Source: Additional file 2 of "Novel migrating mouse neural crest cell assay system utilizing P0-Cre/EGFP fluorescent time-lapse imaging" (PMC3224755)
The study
The authors label neural crest cells genetically in mouse embryos, keep the embryos developing in culture under a fluorescence stereo microscope, and follow the labelled cells over time. They also use implanted beads to test single factors, and assay isolated cells on plates.

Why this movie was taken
It belongs to the bead experiment. A live E9.5 P0-Cre/CAG-CAT-EGFP embryo, embedded in collagen gel under rat serum at 37°C, carries a bead soaked in PDGF-AA (4 µg/ml), implanted in the cranial region. EGFP (green) marks cells in which P0-Cre has been active, used here as the label for neural crest cells and their descendants. The bead is not fluorescent and looks black. Control embryos received vehicle-soaked beads and are not in this movie. Single panel, covering 16 h; the methods give one image every 20 min, but the file holds more frames than that implies, so time per file frame is unsure. No printed clock or scale bar.

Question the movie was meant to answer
Does a local source of PDGF-AA affect the movement of EGFP-labelled cells in the living embryo, and if so, how?

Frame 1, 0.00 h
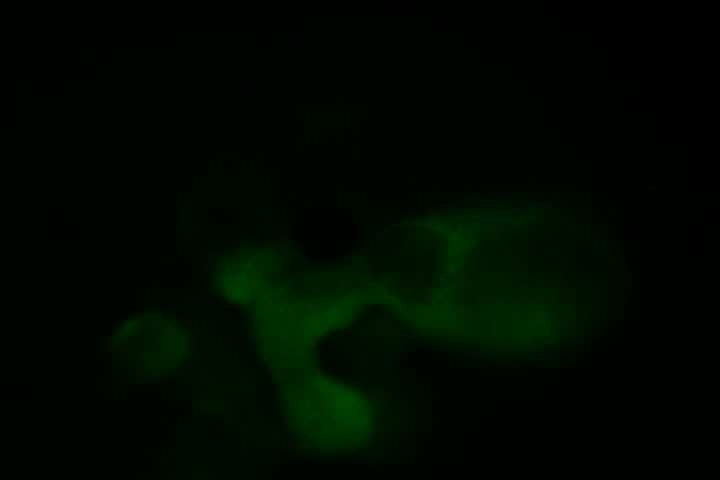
Cranial neural crest cells leave the dorsal neural tube, migrate beneath the surface ectoderm and fill the face and pharyngeal arches, where they form skeleton, connective tissue, neurons and glia. Here, P0-Cre has removed the CAT cassette, so EGFP permanently marks cells with past Cre activity and their descendants. It reports lineage, not current migration, and may include some non-crest cells.

By the start, much of this migration has already happened. Labelled mesenchyme forms a continuous mass that ends in a bright, rounded lobe, probably the mandibular part of the first arch. A maxillary arm runs above the dark oral cleft toward the frontonasal region, and labelled tissue rims a dim disc that is probably the eye. The compact patch at the top of the mass may be the condensing trigeminal ganglion; the separate round structure behind it could be the otic vesicle or second-arch tissue.

The black bead sits just dorsal to this mass, between the presumed ganglion and eye, with little EGFP on its dorsal side. In other work, cranial crest mesenchyme expresses PDGFRα, and PDGF-AA can promote its motility, survival or proliferation. The test is whether labelled cells move toward this source. Individual cells are not resolved, and no response can be judged yet.

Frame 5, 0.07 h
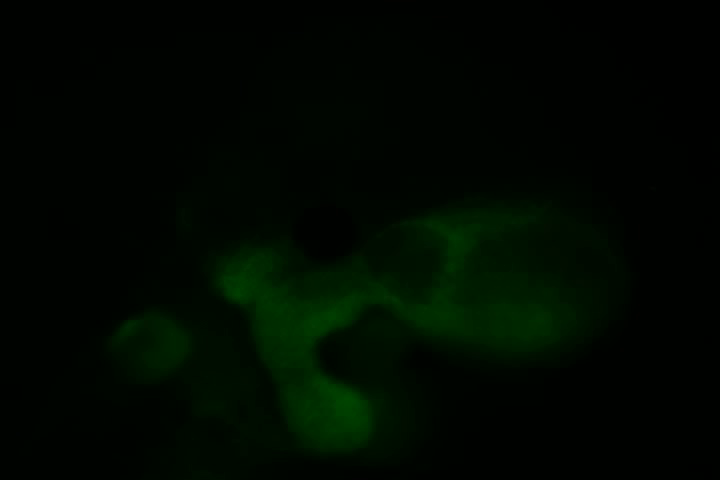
The labelled mesenchyme has not visibly moved: the presumed ganglion, the maxillary arm and the mandibular lobe keep their outlines, and no EGFP-positive tissue has advanced around the bead. The dim tissue just ventral to the bead also looks the same, so this serves as the baseline for any later response.

The lack of change says nothing against PDGF-AA. The labels span only about four minutes, and the file may repeat single exposures, so no new biological time may have passed. In other work, crest cells typically move some tens of micrometres per hour, so even actively migrating cells would probably shift only a few micrometres here, too little to see in a blurred sheet of unresolved cells. PDGF-AA is presumably still diffusing from the bead and beginning to engage PDGFRα, but neither the ligand nor its signalling is visible.

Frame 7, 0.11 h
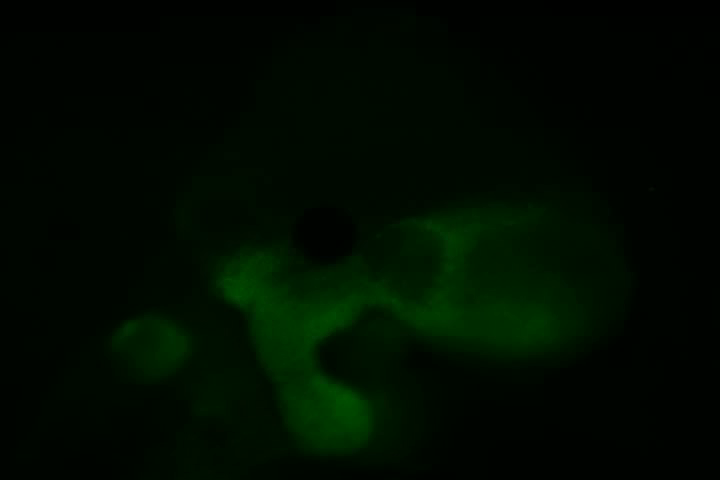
The labelled mesenchyme still shows no migratory response to the PDGF-AA bead. The presumed ganglion, maxillary arm, tissue rimming the eye and mandibular lobe keep their positions, and the dim strip of tissue just ventral to the bead has neither brightened selectively nor advanced. The bead has not visibly moved either.

A faint glow now outlines more of the head, including the tissue dorsal to the bead that carried little EGFP. This is unlikely to mean that labelled cells have arrived or that Cre has switched on in new ones. The glow rises in one step, everywhere at once, and even the medium outside the embryo brightens slightly, whereas recombination followed by EGFP synthesis and maturation would probably take hours. A change in exposure or in how the image was encoded explains it better, so brightness alone should not be read as cell recruitment.

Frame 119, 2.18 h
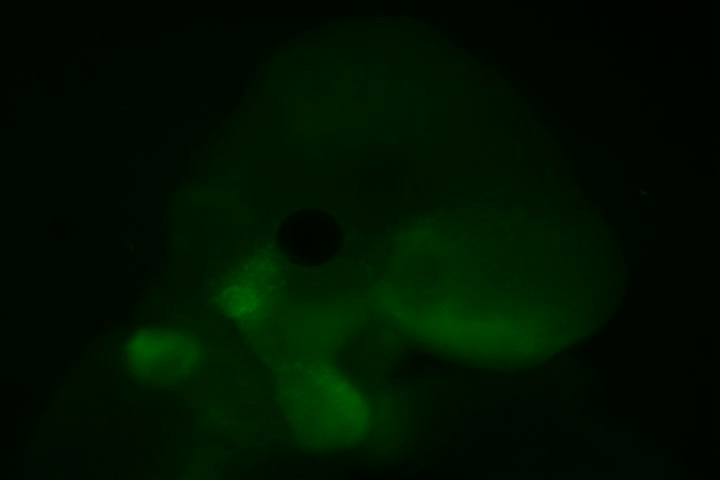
The labelled tissue beside the bead is reorganising, but a directed response to PDGF-AA is not yet established. The presumed trigeminal ganglion changes from a diffuse patch into a compact, bright core with a fainter, speckled fringe reaching the bead's near edge, most clearly in the last 40 minutes or so. The core could be ganglion cells condensing, and the fringe a looser population of crest-derived cells dispersing toward the source. However, the bead itself shifts toward this patch by about a quarter of its diameter, mostly after 1.1 h, and so closes much of the gap. The core has not approached the bead; it now lies slightly farther ventrally.

Meanwhile EGFP fades in the maxillary arm and around the eye, while the ventral frontonasal edge stays bright. Because EGFP is long-lived, rapid cell loss is unlikely. Head tilt or a focal change probably contributes, and could also sharpen the speckles. Tissue just ventral to the bead remains dim, so cells are not gathering all around it.

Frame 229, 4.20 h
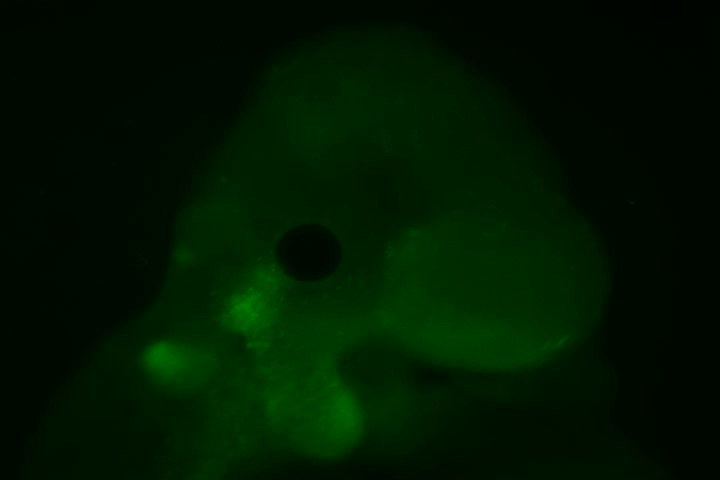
The presumed trigeminal patch is loosening and extending ventrally, away from the PDGF-AA bead, so the compact core I read as condensation at 2.18 h was not a lasting state. Its rounded outline breaks into a broader speckled patch, and from about 2.9 h a speckled tail lengthens toward the first arch, whose proximal part also becomes grainier. These could be crest-derived cells dispersing along the ganglion–arch route, or existing cells coming into focus as the head tilts.

The fringe still reaches only the bead's near edge. Labelled cells form no collar, and the tissue just ventral to the bead stays dim. The core-to-bead gap narrows slightly, but the bead sinks ventrally as the whole head settles and foreshortens, so this is weak evidence for attraction. Spreading in both directions fits a general rise in motility at least as well as chemotaxis.

A small EGFP-positive spot also emerges near the dorsal hindbrain margin, perhaps a crest cluster or ganglion rotating into view.

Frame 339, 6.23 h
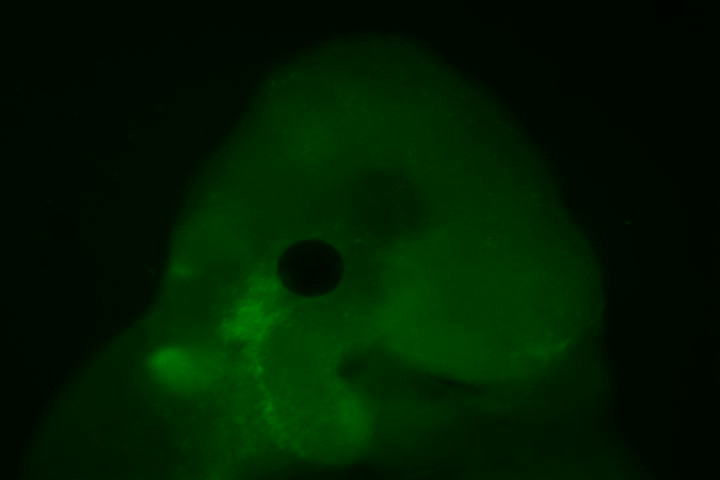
The labelled tissue between the presumed trigeminal ganglion and first arch is resolving into a beaded strand along the arch's posterior border, leading away from the PDGF-AA bead. It does not simply grow out from the ganglion: a separate bright cluster appears in the arch by about 5.2 h, and the gap between it and the ganglion's tail fills at 5.9–6.2 h. Crest-derived cells, possibly glial precursors on the mandibular nerve, may be aligning along this route. Alternatively, a tissue boundary is folding or turning into focus, which the simultaneous faint arc beneath the bead supports.

The ganglion-side fringe brightens and broadens beside the bead, and a few isolated specks appear ventral to it, but labelled cells still form no collar. The bead continues to settle ventrally, so the slightly smaller gap is weak evidence for attraction. Speckles also spread along the distant frontonasal edge, so increasing graininess is not specific to the bead.

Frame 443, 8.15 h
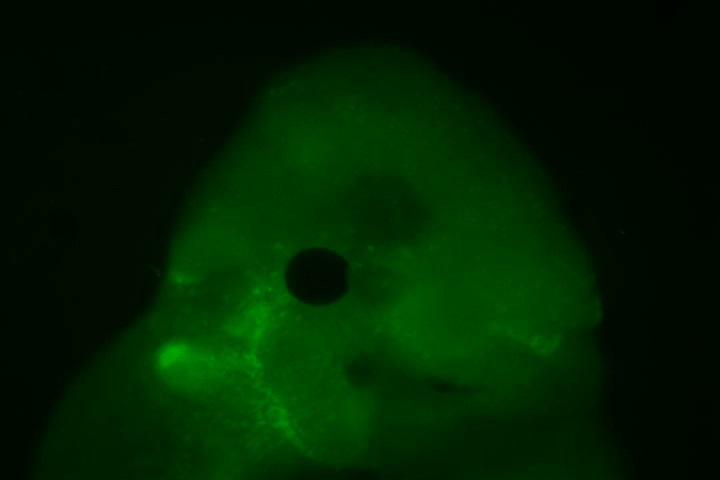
The presumed trigeminal patch is breaking up from a hazy mass into separate bright specks, probably single crest-derived cells or small clusters. This starts around 7.2 h and is clear by 8.15 h, when a loose scatter runs dorsally beside the bead. The diffuse fringe that touched the bead has faded, and most specks stop short of it. A few lie along its dorsal side, but the clearest one, toward the eye, was already faintly present at 6.23 h and has stayed near the bead rather than arriving from the patch. The bead-to-patch distance hardly changes, so dispersal fits better than accumulation at PDGF-AA.

The arch-border strand thickens, and by 8.15 h a speckled bridge links it to the round structure behind, which could mean cells are spreading between the first and second arch territories. However, the mandibular lobe loses its contrast while specks sharpen at the distant frontonasal edge too. Flattening of the head or a change in focal depth could therefore be revealing superficial cells, so not every new speck need be a migrant.

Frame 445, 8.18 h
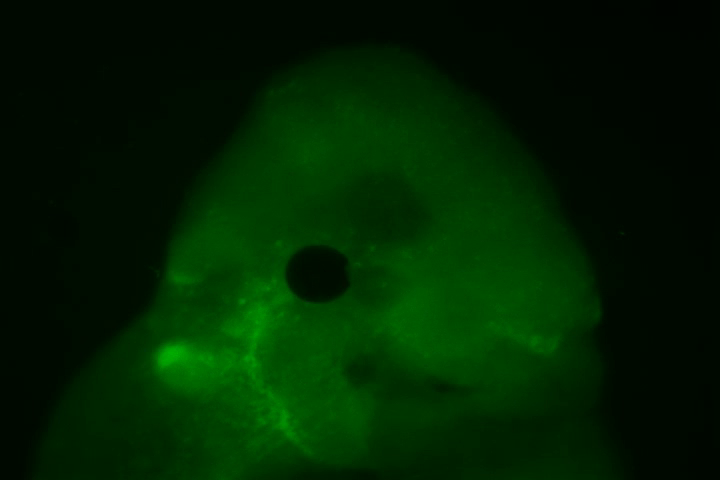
The labelled cells rearrange locally without gathering at the PDGF-AA bead. Among the specks dorsal to the presumed trigeminal patch, the bright pair seen at 8.15 h gives way to a different arrangement, with one clear speck farther from the bead and fainter ones nearer it. These may be the same cells moving in mixed directions, but individual identities cannot be followed. The clear specks on the bead's dorsal side and toward the eye stay beside it, so the bead's edge gains no obvious new cells.

Along the arch border, a small ring within the strand disappears, leaving a narrower, straighter line. Crest-derived cells may be exchanging neighbours and aligning there, although a slight focal change could also hide the ring.

This much change is implausible for crest migration in two minutes, but a new exposure begins between these frames: about 7 minutes later if the 16 h is spread evenly over the film's exposures, longer if the stated 20-minute interval applies. The bead shifts dorsally by only about 3% of its diameter while the rest of the head stays still, which is too little to create or hide an approach.

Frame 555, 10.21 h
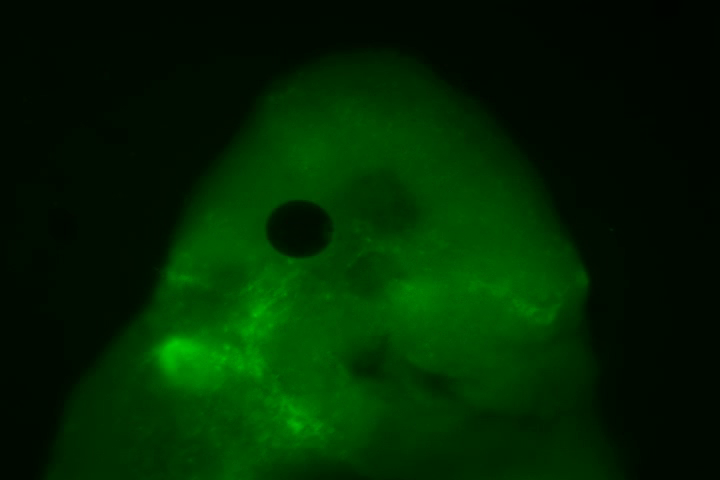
The presumed trigeminal population becomes drawn out into streaks pointing toward the PDGF-AA bead, the clearest bead-oriented pattern so far. The speckled patch elongates from about 9.2 h, with fine streaks reaching close to the bead's ventral margin at 9.53 h. This could be crest-derived cells aligning along a ligand gradient, or along a nerve branch. But the bead itself moves dorsally by over half its diameter, mostly between 8.87 and 9.53 h. More than a third of a diameter comes in a single step at about 9.4 h, while the eye stays in place, so the bead has slipped relative to the face rather than been carried with it. The streaks lie partly in the zone it has just vacated, so it may have stretched the tissue or uncovered cells it was hiding. Labelled cells still form no collar, and the specks on the bead's dorsal side are lost from view, perhaps now covered by it.

Along the arch border, the strand breaks into an upper patch and a broader distal cluster, with a gap clear by 9.88 h, so the strand I described at 6.23 h was not a lasting track. Specks also outline the presumed eye and extend along the maxillary–frontonasal side. The frontonasal edge shifts dorsally too, so head reshaping or focus probably contributes.

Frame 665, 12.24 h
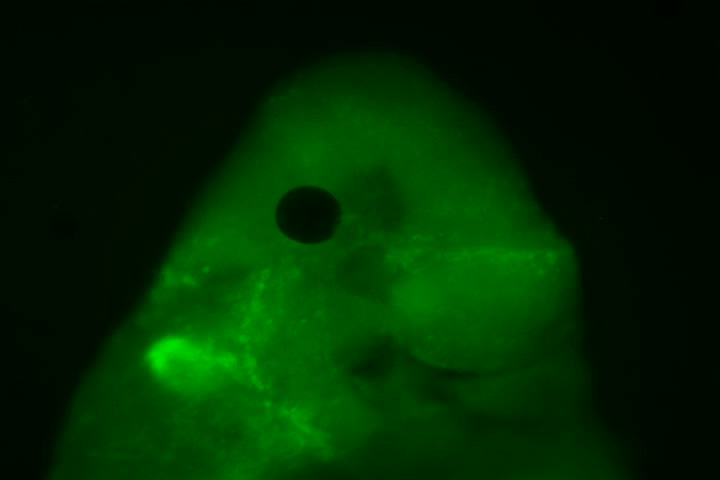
The presumed trigeminal population loses its orientation toward the PDGF-AA bead, so the streaks at 10.21 h were not the start of sustained attraction. The broad fan still points at the bead at about 10.9 h, narrows by about 11.2 h, then thins into a sparse, beaded line that ends well short of the bead. The bead first slips toward the eye by about 0.4 of its diameter, and slightly ventrally, until about 11.1 h, then swings back dorsally and toward the back of the head by 11.7 h. Some of the lost alignment and widening gap is therefore its own displacement. A few specks touch its edges in passing, but no collar builds up.

Labelled cells instead favour existing routes. A file of specks rebridges the gap in the arch-border strand, and the bright round structure behind extends a denser arm toward it. Crest-derived cells may be aligning along cranial nerves or arch boundaries, without evident guidance by the bead.

The frontonasal band straightens along the dorsal border of an increasingly rounded swelling, probably from tissue growth, folding or tilt. New specks near the dorsal hindbrain margin could be migrants or newly in focus.

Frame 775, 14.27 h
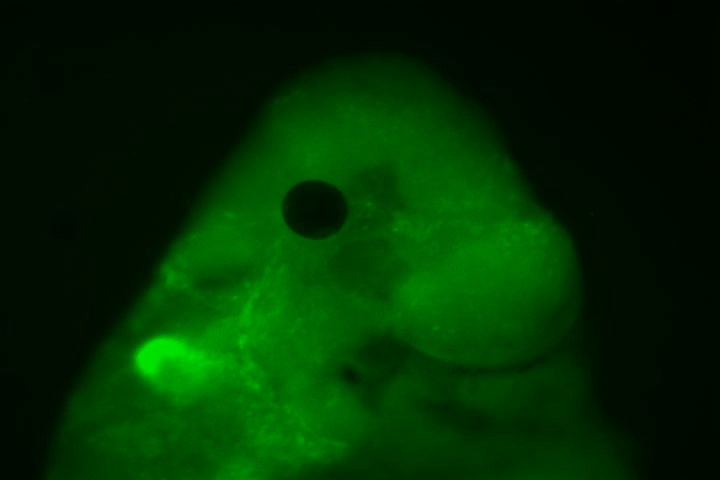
The presumed trigeminal population re-forms a line pointing toward the PDGF-AA bead, so the orientation lost at 12.24 h is intermittent. The sparse beaded file broadens by 12.9 h, then resolves by 13.94 h into a fine, nearly continuous streak, still partly visible at 14.27 h. Its fibre-like form suggests crest-derived cells, perhaps glial precursors, lined up along a nerve branch, although a ligand gradient could also orient them. Its bright part stops short of the bead, with only a faint extension toward the ventral margin.

On the bead's opposite side, labelled cells do not accumulate. A bright speck lies against its eye-side edge from about 12.6 to 13.2 h. A gap then opens between them, partly because the bead swings dorsally, and by 14.27 h what is probably the same speck sits in a loose row leading to the frontonasal population. This is weak evidence against local attraction. At the same time the frontonasal band loosens into scattered specks as the swelling below it bulges, so dispersal or tissue reshaping could shift these specks too.

Distal arch cells also spread into a looser speckled field. The round structure behind shows a crescent around a dimmer centre, while its arm fades, perhaps through rotation or focus; its brightest part reaches the limit of the display, so small changes there cannot be read.

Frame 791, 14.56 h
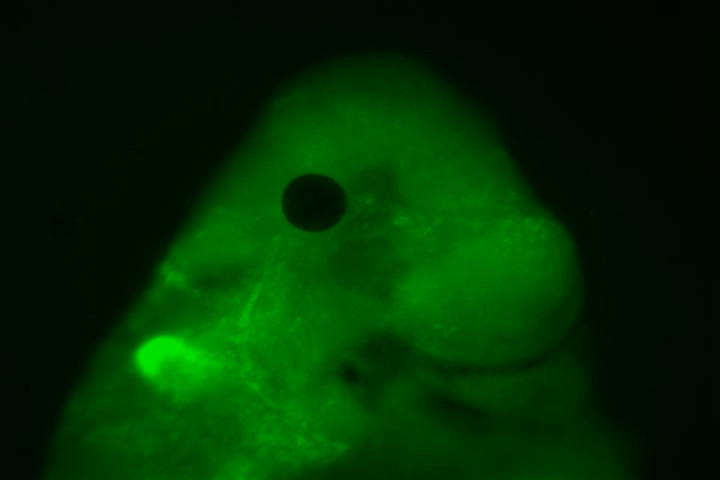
The labelled cells on the ganglion side of the PDGF-AA bead now form a smooth, fibre-like track rather than a file of separate specks. The bright streak narrows by 14.36 h, and by 14.51–14.56 h a fine thread links it to a small spot just short of the bead's ventral margin. That spot was already faintly present at 14.27 h, so the track is filling in or sharpening more than advancing. This favours crest-derived glial precursors along a trigeminal nerve branch over a front of cells chasing ligand, although a slight focal change could also merge or hide specks.

The bead shifts slightly dorsally while the streak's bright part stays in place, so the gap does not close. The specks toward the presumed eye remain but do not increase, which gives no further support to the hint of local approach there. Ventrally, the beaded strand along the arch border fades and thins, while the distal arch population stays scattered.

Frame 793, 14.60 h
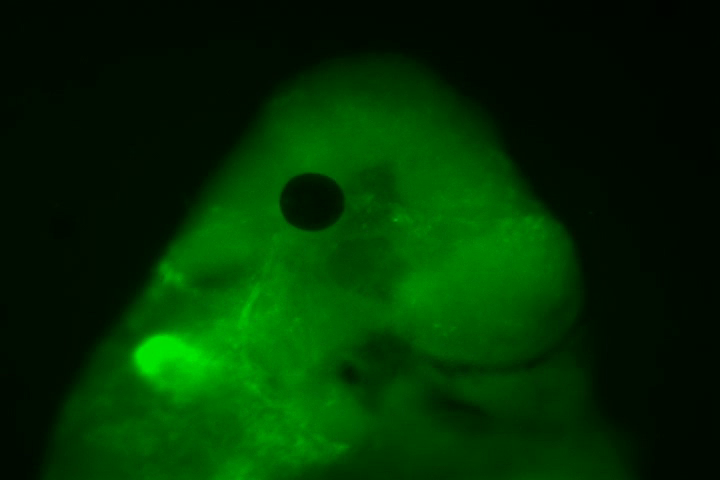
The labelled tissue shows no directed response to the PDGF-AA bead over this short interval, and the fibre-like track does not advance. Its bright proximal segment persists as a short, blunt streak in the presumed trigeminal region and becomes somewhat brighter, while the faint thread beyond it and the small spot at its end remain in place, a little less sharp. A track that keeps its course from one exposure to the next fits a stable nerve branch with crest-derived glial precursors better than cells extending and retreating within minutes, although a ligand gradient could still act on cells along it.

The bead, the dorsal head and the bright round structure behind the arch all shift very slightly toward the back of the head, by about 2% of a bead diameter or less, suggesting minor whole-head drift rather than bead-specific movement. The whole field also brightens by a few per cent, so the brighter streak and fuller crescent of the round structure need not mean more labelled cells. Toward the presumed eye, one speck sharpens where it already lay, while its neighbours blur, so labelled cells still form no collar.

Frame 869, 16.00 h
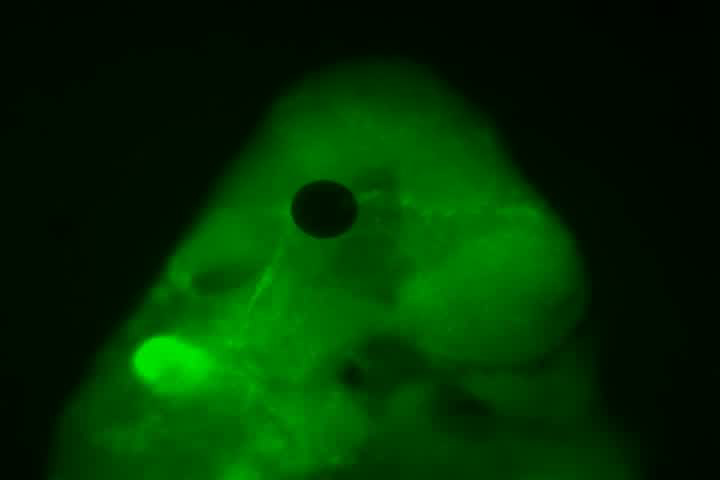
The labelled cells extend along a track toward the PDGF-AA bead, giving the strongest hint of directed movement so far. The streak from the presumed trigeminal region lengthens almost to the bead's ventral margin by 15.06–15.30 h. From about 15.1 to 15.8 h its brightest segment then shifts beadward by about half a bead diameter, while its proximal end thins. The round structure behind the arch barely moves, so head drift alone does not explain this. Crest-derived cells may be moving along a fixed route, although different parts of that route could also be sharpening in turn. In the last exposures the bright segment stops advancing, and the bead slips slightly toward the eye.

On the eye side, specks merge into a short streak beside the bead, in line with a straighter frontonasal file; the bead's own shift closes part of the remaining gap. Together, the two tracks resemble the ophthalmic nerve's course, passing dorsal to the presumed eye, so pre-existing anatomy could guide these cells as well as PDGF-AA. After 16 h they form bead-oriented lines but no collar; only comparison with vehicle beads can establish attraction.

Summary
P0-Cre permanently marks cranial neural crest and its descendants with EGFP. In other work, PDGFRα is needed for normal crest migration in mice (PMC7667248), and PDGF-A beads attract migratory Xenopus crest in culture (PMC5536867). At 0 h, labelled tissue already fills the first arch, the presumed trigeminal region and the border of the eye, with little dorsal to the bead.

By 2.18 h, the presumed trigeminal patch has a compact core and a speckled fringe touching the bead. From about 4 to 8 h, it loosens into specks, probably single cells or small clusters, while a beaded strand forms along the arch's posterior border. Streaks point toward the bead near 9.5–10.9 h, weaken by 12.24 h and return by 14 h. By 16 h, a thin track reaches almost to the bead's ventral margin, and a short streak lies on its eye side in line with a frontonasal file.

The bead slips, the head changes shape, and the sparsely labelled dorsal head glows steadily brighter, about sevenfold after the first exposure. Some apparent cell movement and brightening therefore probably reflects tilt, focus, exposure or background fluorescence.

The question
Partly. Labelled cells come to form lines pointing at the PDGF-AA bead, which is consistent with attraction. The best evidence is at 15.1–15.8 h, when the brightest part of the ganglion-side track shifts beadward by about half a bead diameter. The streaks at 9.53–10.21 h are weaker evidence, because they appear around the time the bead suddenly slips dorsally. Against strong attraction, the lines are intermittent, no collar forms, specks near the bead do not build up over 16 h, and from 4 to 8 h much of the rearrangement follows the arch border, away from the bead. On the eye side, specks are present from about 8 h, and one that touches the bead later separates from it. The bead moves dorsally by about one diameter between 8.18 and 14.27 h, far more than the eye beside it. In the same study's bead-free embryo, seen from another angle, labelled cells also form specks and short files, so these patterns alone do not need a PDGF source. Single cells cannot be tracked, so chemotaxis, increased motility and growth along normal nerve routes remain possible. Matched vehicle-bead embryos are needed.

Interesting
1. The ganglion-side and frontonasal tracks, clearest at 16 h, resemble trigeminal ophthalmic branches, and the bead lies where they would meet. Labelled glial precursors may follow axons; in other work, such precursors form as crest cells enter young nerves (PMC6443887). Confidence is moderate for fibre-like organisation, low for nerve identity. Staining for neurofilament and SOX10, with beads placed off this route, would test it.

2. The arch-border strand appears by about 6 h, breaks near 10 h and is rebridged by 12.24 h. Crest cells could be exchanging neighbours along a nerve or arch boundary. Confidence is low to moderate, because folding or focus could mimic this. Confocal or light-sheet tracking of sparsely labelled cells would distinguish them.

3. The round structure behind the arch becomes the brightest tissue, but only from about 6 to 11 h does it gain on the dorsal head, by roughly a third; after about 12 h its brightest part reaches the display limit. If it is the otic vesicle, its label could reflect non-crest P0-Cre activity; if the facial ganglion or second-arch tissue, crest condensation. I am confident of the 6–11 h gain, but unsure why it happens. Sections stained for PAX2, SOX10 and EGFP would identify it, and fixed-exposure three-dimensional imaging would test whether its EGFP truly rises.

